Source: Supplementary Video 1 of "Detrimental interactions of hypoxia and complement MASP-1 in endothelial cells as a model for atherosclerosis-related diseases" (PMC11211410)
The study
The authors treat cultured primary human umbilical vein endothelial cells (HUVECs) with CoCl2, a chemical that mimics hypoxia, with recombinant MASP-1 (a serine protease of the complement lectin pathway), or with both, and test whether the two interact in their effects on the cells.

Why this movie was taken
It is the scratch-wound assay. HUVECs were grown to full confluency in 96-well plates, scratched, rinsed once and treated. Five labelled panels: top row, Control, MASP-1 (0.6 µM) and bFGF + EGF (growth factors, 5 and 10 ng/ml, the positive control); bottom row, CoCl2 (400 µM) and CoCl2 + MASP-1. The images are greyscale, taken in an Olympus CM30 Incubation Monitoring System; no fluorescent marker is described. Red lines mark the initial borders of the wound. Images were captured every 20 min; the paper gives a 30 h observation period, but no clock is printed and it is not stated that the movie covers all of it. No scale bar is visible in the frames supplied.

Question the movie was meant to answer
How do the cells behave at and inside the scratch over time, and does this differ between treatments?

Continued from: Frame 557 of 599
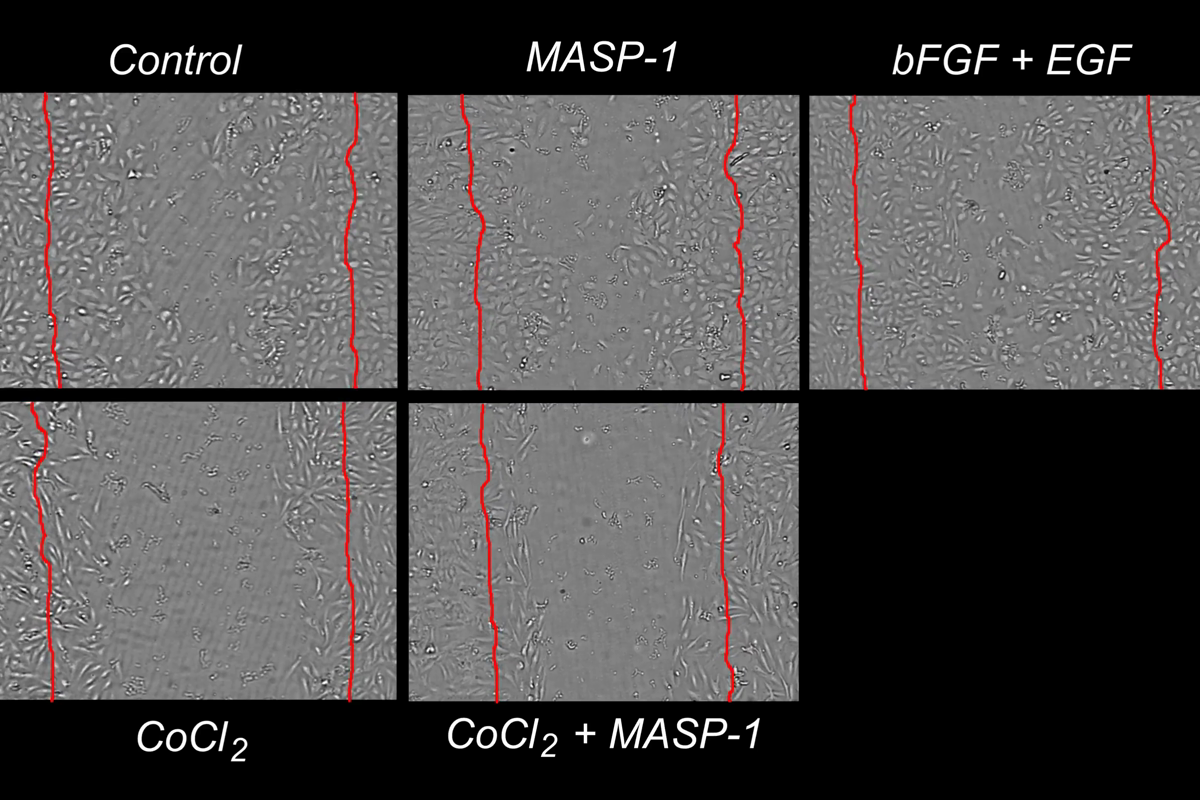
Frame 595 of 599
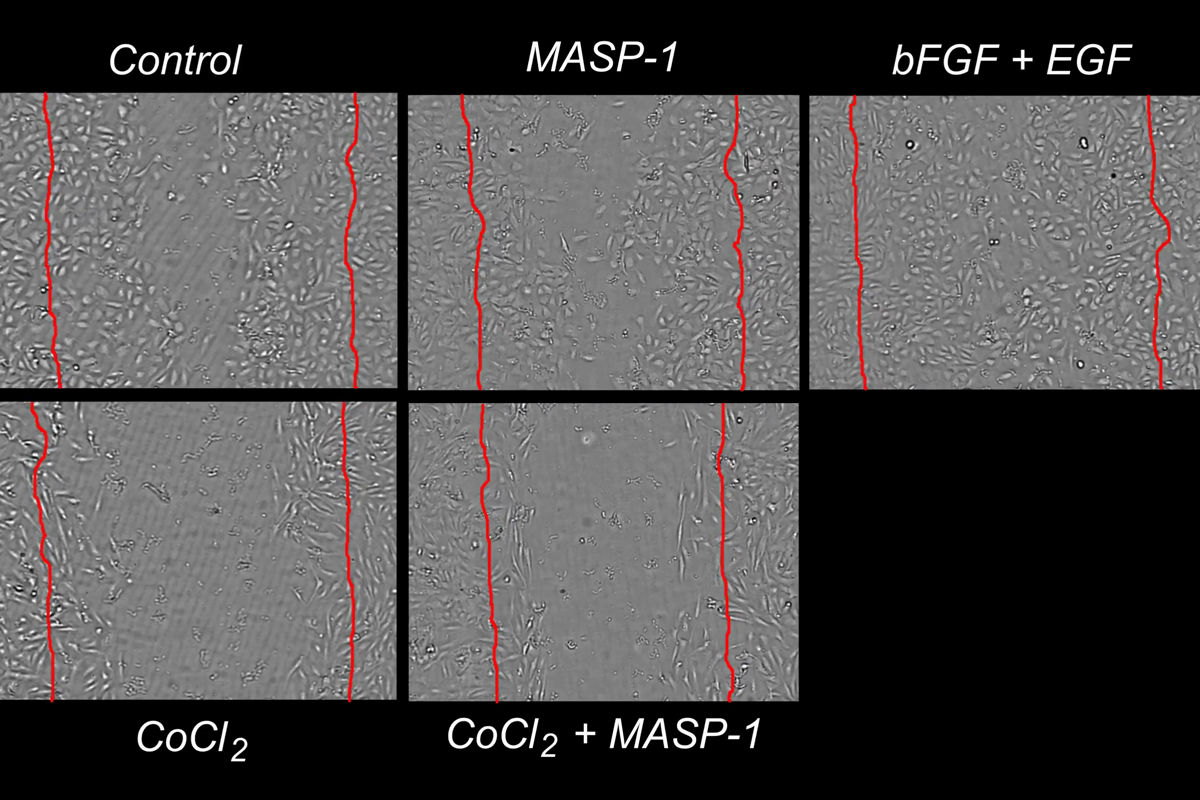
The HUVECs end the movie much as the last intervals suggested: still motile and dividing without cobalt, with the wound essentially filled only under growth-factor drive. With bFGF + EGF, cells now span the gap at close to the density of the sheets behind the borders, a little sparser in the middle, so the layer is approaching confluence, though junctions cannot be seen here. A flat cell in that middle rounds to a bright body and is a close pair at the same spot one capture later, and two other cells have contracted into large, tight balls. These are best read as mitoses, which would help explain how the gap fills without thinning the sheets.

In Control, a slender leader stretches ahead of the upper group and a lower-front cell becomes more angular. The open strip is narrower but persists. Cells around the lower tangle keep rearranging it, whereas clumps in the cell-free CoCl2 gap hold their shape and place; this contrast supports traction by arriving cells. MASP-1 fronts edge inward and are now only mildly uneven.

CoCl2 and combination fronts are static, with border-parallel spindles persisting in the latter. Their cells also move far less than early in the movie, so cobalt probably causes a growing loss of motility, through HIF-1α or toxicity. MASP-1 gives no visible rescue, although each condition is only one well here.

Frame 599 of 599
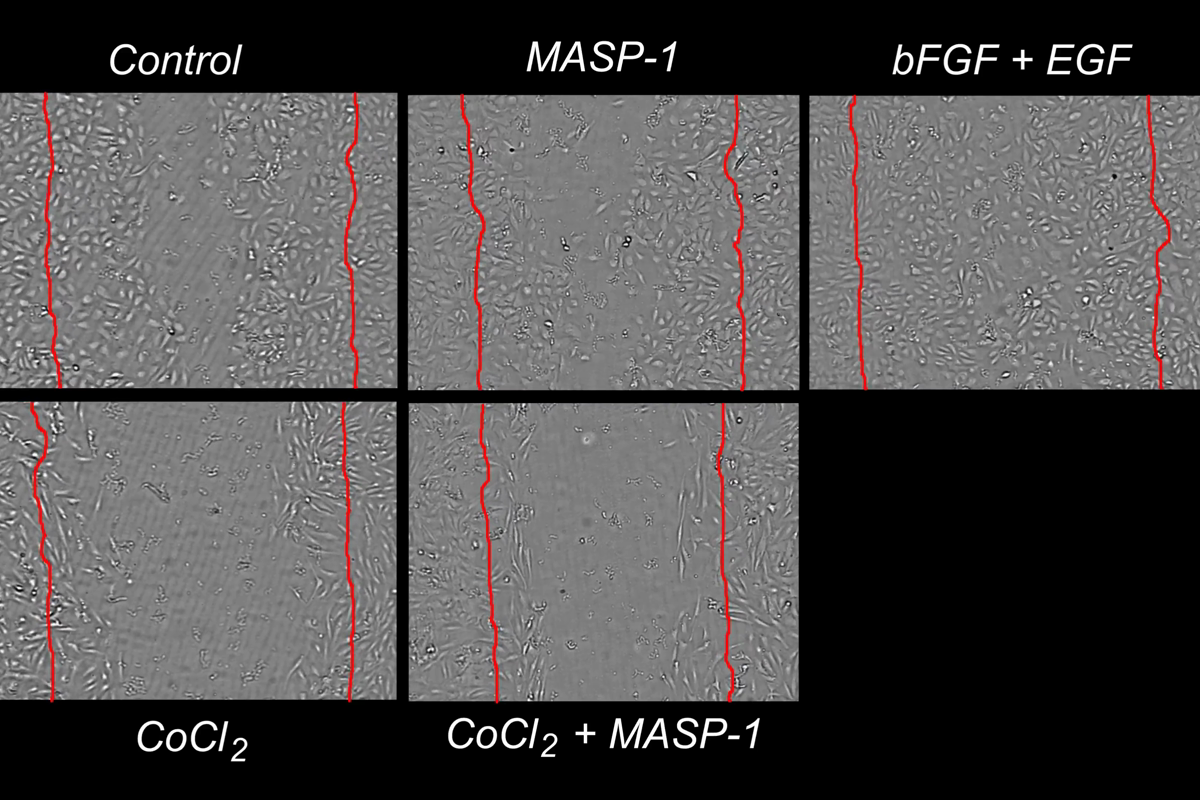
The HUVEC fronts do not move measurably in this last step, a single new capture and so about 20 min, too short for slow crawling to shift a margin, but dividing cells change visibly. With bFGF + EGF, the close pair loses its refractility, and the two large round bodies are replaced by smaller bright pieces at the same spots, as expected when mitotic cells split and begin to re-spread, though the daughters cannot be picked out with confidence. In the MASP-1 gap, two cells that lay flat or spindle-shaped in the previous captures are now close, refractile pairs in the same places, so these are probably divisions rather than debris.

The final state is therefore the one already reached. Growth factors have filled nearly the whole wound, Control and MASP-1 keep a narrow open strip, roughly a fifth to a quarter of the original gap, and CoCl2 and the combination leave more than half of theirs open. Cobalt-treated cells elongate but move and divide little, so cobalt probably limits both recruitment and cell supply more than shape change. MASP-1 neither matches the growth factors nor visibly relieves that limit, but one well per condition cannot establish whether the two treatments interact.

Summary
Scratching removes neighbours from HUVECs at the wound edge. The freed cells polarise, protrude and crawl into the gap, others follow, and division later adds cells. The movie holds about 160 captures; at the stated 20 min each it spans about 53 h, longer than the 30 h given in the paper, and times here use that scale. Advance was not measurable by 1.3 h (frame 13). By 5 h (frame 57) edge cells had crossed the borders, most clearly with bFGF + EGF, and by about 12 h (frame 131) the wells had separated. From about 20 h, dividing cells became common in Control and bFGF + EGF and were seen with MASP-1: a flat cell rounds, is a close pair one capture later and re-spreads (frames 288–307). From about 37 h (frame 419) growth-factor-treated cells dispersed across the remaining gap, filling nearly all of it by the end. Control and MASP-1 closed steadily but kept an open strip. CoCl2 and the combination advanced slowly, then nearly stopped in the last third.

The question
Partly answered. HUVECs enter the scratch as loosely spaced, individually crawling cells, and the treatments differ. bFGF + EGF fills the wound most (frames 389, 497, 599), to near sheet density. MASP-1 ends with a fraction of its gap open similar to Control, roughly a fifth to a quarter; its lopsided start (frame 207) largely evens out, so no clear effect is shown. This agrees with earlier work in which MASP-1 did not change HUVEC wound closure (PMC11012537). CoCl2 advances about half as far as Control from each border and leaves more than half the gap open. CoCl2 + MASP-1 advances no more than CoCl2, and probably less, so MASP-1 gives no visible rescue. Its gap began narrowest, so its remaining width misleads. One well per condition cannot establish an interaction, and the movie cannot tell a specific HIF-1α effect from toxicity.

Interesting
First, division separates the wells. Counting transient close pairs gave about 50 each in Control and bFGF + EGF, almost all after 20 h, and about 20 with MASP-1. The two cobalt wells gave five together, with a few more found by eye and none clear after about 20 h. Cobalt therefore probably limits cell supply, in line with G2 arrest and apoptosis reported in CoCl2-treated HUVECs (PMC12771653). Confidence is high for the contrast and low for the exact counts, because contrast differs between wells and some pairs are missed. Similar counts in Control and bFGF + EGF suggest that the growth-factor lead owes much to migration. EdU labelling, nuclear tracking and mitomycin C would test both points.

Second, cobalt-treated cells lose motility with time. Movement within the sheets falls by about half in both cobalt wells, earlier and more gradually in the combination and after about 20 h with CoCl2 alone, while it stays level in the other wells. The deficit is thus a progressive decline rather than a fixed slow speed. Viability staining, cobalt washout and HIF-1α knockdown would separate reversible restraint from cell death.

Third, cobalt-treated cells near the edges become long spindles, often parallel to the border in the combination (frames 497, 599), whereas Control cells stay shorter. This could reflect altered actin and junctions, or a partial mesenchymal shift. I am confident of the shape, not of the cause. Staining for actin, VE-cadherin and SM22α would test it.

